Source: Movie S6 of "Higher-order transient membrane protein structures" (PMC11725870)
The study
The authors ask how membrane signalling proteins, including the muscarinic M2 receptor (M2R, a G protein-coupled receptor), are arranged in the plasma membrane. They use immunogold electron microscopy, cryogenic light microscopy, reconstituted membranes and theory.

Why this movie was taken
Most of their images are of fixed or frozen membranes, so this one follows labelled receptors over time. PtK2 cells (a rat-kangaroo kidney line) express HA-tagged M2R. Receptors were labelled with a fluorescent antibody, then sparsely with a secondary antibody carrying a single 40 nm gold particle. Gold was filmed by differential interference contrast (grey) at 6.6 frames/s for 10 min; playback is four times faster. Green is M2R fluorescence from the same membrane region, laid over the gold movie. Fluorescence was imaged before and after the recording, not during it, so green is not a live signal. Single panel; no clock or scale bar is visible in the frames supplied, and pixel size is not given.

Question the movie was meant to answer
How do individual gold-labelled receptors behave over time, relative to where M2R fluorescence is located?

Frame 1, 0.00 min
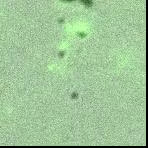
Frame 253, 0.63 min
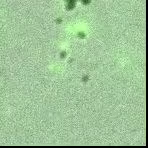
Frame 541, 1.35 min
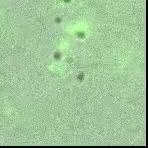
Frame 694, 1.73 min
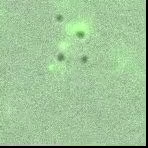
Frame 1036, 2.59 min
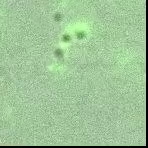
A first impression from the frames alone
Gold and M2R map match best at the end, nearly one label per fluorescent lobe. Frames: at the start the held receptor lies at the dense patch's lower edge and the smaller-patch receptor just below its patch. Both are offset in a similar direction by about one particle-image width. By 10.00 min the held receptor is in the dense patch's brightest lobe, the roamer is on its outer, dimmer lobe, and the smaller-patch receptor, the fifth label and the outside receptor each sit on their own enriched spot. Inference: the overlaid map may be, or be dominated by, the image taken after the recording, with drift in between. If so, the earlier 'entry into patches' is partly a changing registration error. More radically, some patches may be receptor clusters travelling with, or gathered by, the antibody-gold labels, and not pre-existing domains. Against a strict one-to-one match, a diffuse M2R spot to the side has no resolved gold, and patches look wider than gold images. The rival reading is that real receptors settle into pre-existing domains. Separating these matters more than any single track.

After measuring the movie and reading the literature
Overlay map fits the movie's end, not start
In this one film, the still green picture of receptor patches is offset from the gold-tagged receptors by more than a gold-image width at the start and fits their arrangement best at the end, so some apparent movement into patches may be the specimen shifting under a picture that matches the last frames, although real settling could not be ruled out.

The deciding test cannot be run: the separate before and after fluorescence images are not supplied, and no clean fiducial is visible. What follows concerns one movie and five gold labels.

The movie shows gold-tagged M2 receptors moving over a still green image of M2R-rich patches. The reader noticed that gold and green agree best at the end. That is confirmed.

The green map is fixed, but three of five labels (the held, the smaller-patch and the outside receptor) slide up over it by 8, 9 and 18 pixels; a gold image is about 6 wide. Using green from frames 600-1700, before the final sites were occupied, the final five-gold arrangement ranks first of 6,930 rigid shifts at zero shift, while the starting arrangement ranks 269 of 4,680. One label per lobe is good for three of five and approximate for two.

Not every measurement agrees. Only three of five labels improve steadily to the end; the roamer's match peaks slightly earlier and the fifth label's is irregular. If a free shift is allowed, the arrangement fits only moderately better late than early, so its shape alone dates the map weakly.

The account I prefer, at about 60%, is that an image matching the end was overlaid on a specimen that slowly shifted. The held and smaller-patch receptors keep nearly the same separation while both appear to enter green, and one decaying shift explains both. The paper does not say which image is shown and describes no drift correction. Against it, an off-gold disc that moves up with them later had moved down earlier, when the held receptor was still; the outside receptor moved twice as far, and the fifth went the other way. Stage drift, membrane movement and true receptor motion are not separated.

Real settling remains a serious rival (about 25%). The roamer, linked in 540 of 572 kept frames, crosses the field, stays near the patches, leaves and returns, which supports the authors' point about free receptors.

The vivid green at the end is partly a display effect: green is clipped in about 40% of dense-patch pixels early and released when dark gold sits there.

The idea that labels carry or create patches is not excluded, but only 4 of 6 compact sub-spots have a gold within about 4 pixels, the diffuse spot has none, and gold usually quenches dye. There is no control movie.

This is a caution about one overlay, not new receptor biology.

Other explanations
1. Real settling of receptors into stationary domains with a correctly registered map (about 25%). For: the roamer, linked in 540 of 572 kept frames with no gap over 50 frames, travels from (75,95) to the dense patch, leaves green near frame 3249 at (56,36) and returns, far beyond any drift; O and F move individually; the disc is a poor fiducial; authors state puncta stayed relatively stationary. Against: H and S keep nearly the same separation while both 'enter'. Needed test: registered pre-recording image; cannot be run.

2. A constant misregistration, for example pre-recording image or channel offset, later cancelled by chance drift (about 10%). For: H and S fit at any time with one shift. Against: O's improvement and the five-gold peak at zero shift near the end.

3. Label-made or label-carried green spots: antibody cross-linking, or gold scatter in the green channel (about 12% for at least one compact spot; can coexist with the others). For: 4 of 6 resolved compact sub-spots (two dense lobes, S, margin) have a gold within about 4 px at the end; the polyclonal whole-IgG gold secondary binds the Alexa 488 primary. Against: the bright far sub-spot is 5.5 px from gold and the diffuse spot has none; the dense patch is much wider than gold; gold commonly quenches attached dye (10 nm gold). Needed test: cells without gold or with monovalent gold; not available.

4. Codec or clipping artefact as the cause of the position result (about 3%): three map epochs agree. Clipping does affect the brightness impression.

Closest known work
Nearest opened: PMC11725870 (source; opened, checks, supplement 6-9). Same movie; says puncta were relatively stationary. Left as new: only a measured caution about registration of this one overlay.
PMC5357795 (opened in passages): dye and gold positions need not report the same molecules, gold quenching dye by about 95%. Same caution on pairing gold with fluorescence; differs in 10 nm CLEM probes and no time-lapse overlay.
PMC5595841 (opened in passages): large Qdot labels slow B-cell receptors. Same label-perturbation issue; no overlay.
PMC11725812 (companion; opened in passages): HOTS simulation; no gold/DIC movie in the passages read.
PMC8655078 (abstract only): drift is a common problem and can be corrected without fiducials; nothing on this movie.
PMC3605596 (abstract only): single M2R imaging; no gold.

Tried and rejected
- Off-gold disc as a drift fiducial: first reading looked supportive; re-tracking with controls showed an early downward move not shared by H, and loss after frame 3445. Ring at left: changes shape. Both downgraded.
- First roamer and F links jumped to neighbouring golds before about frame 1900. The roamer was re-linked; F before 1900 was not used except a rough starting value.
- All-frame luminance map was contaminated by gold halos; repeated with masked early frames and chroma.
- Shared fast jitter: weak, |r| mostly <0.5, so not shown.
- Single rigid drift for all labels: rejected, H-O changes (22,17) to (22,23) and F goes the other way.
- Rising green at H as biology: rejected, clipping release.
- Two-Gaussian fit of the dense patch: unstable, so two point sources are not claimed.

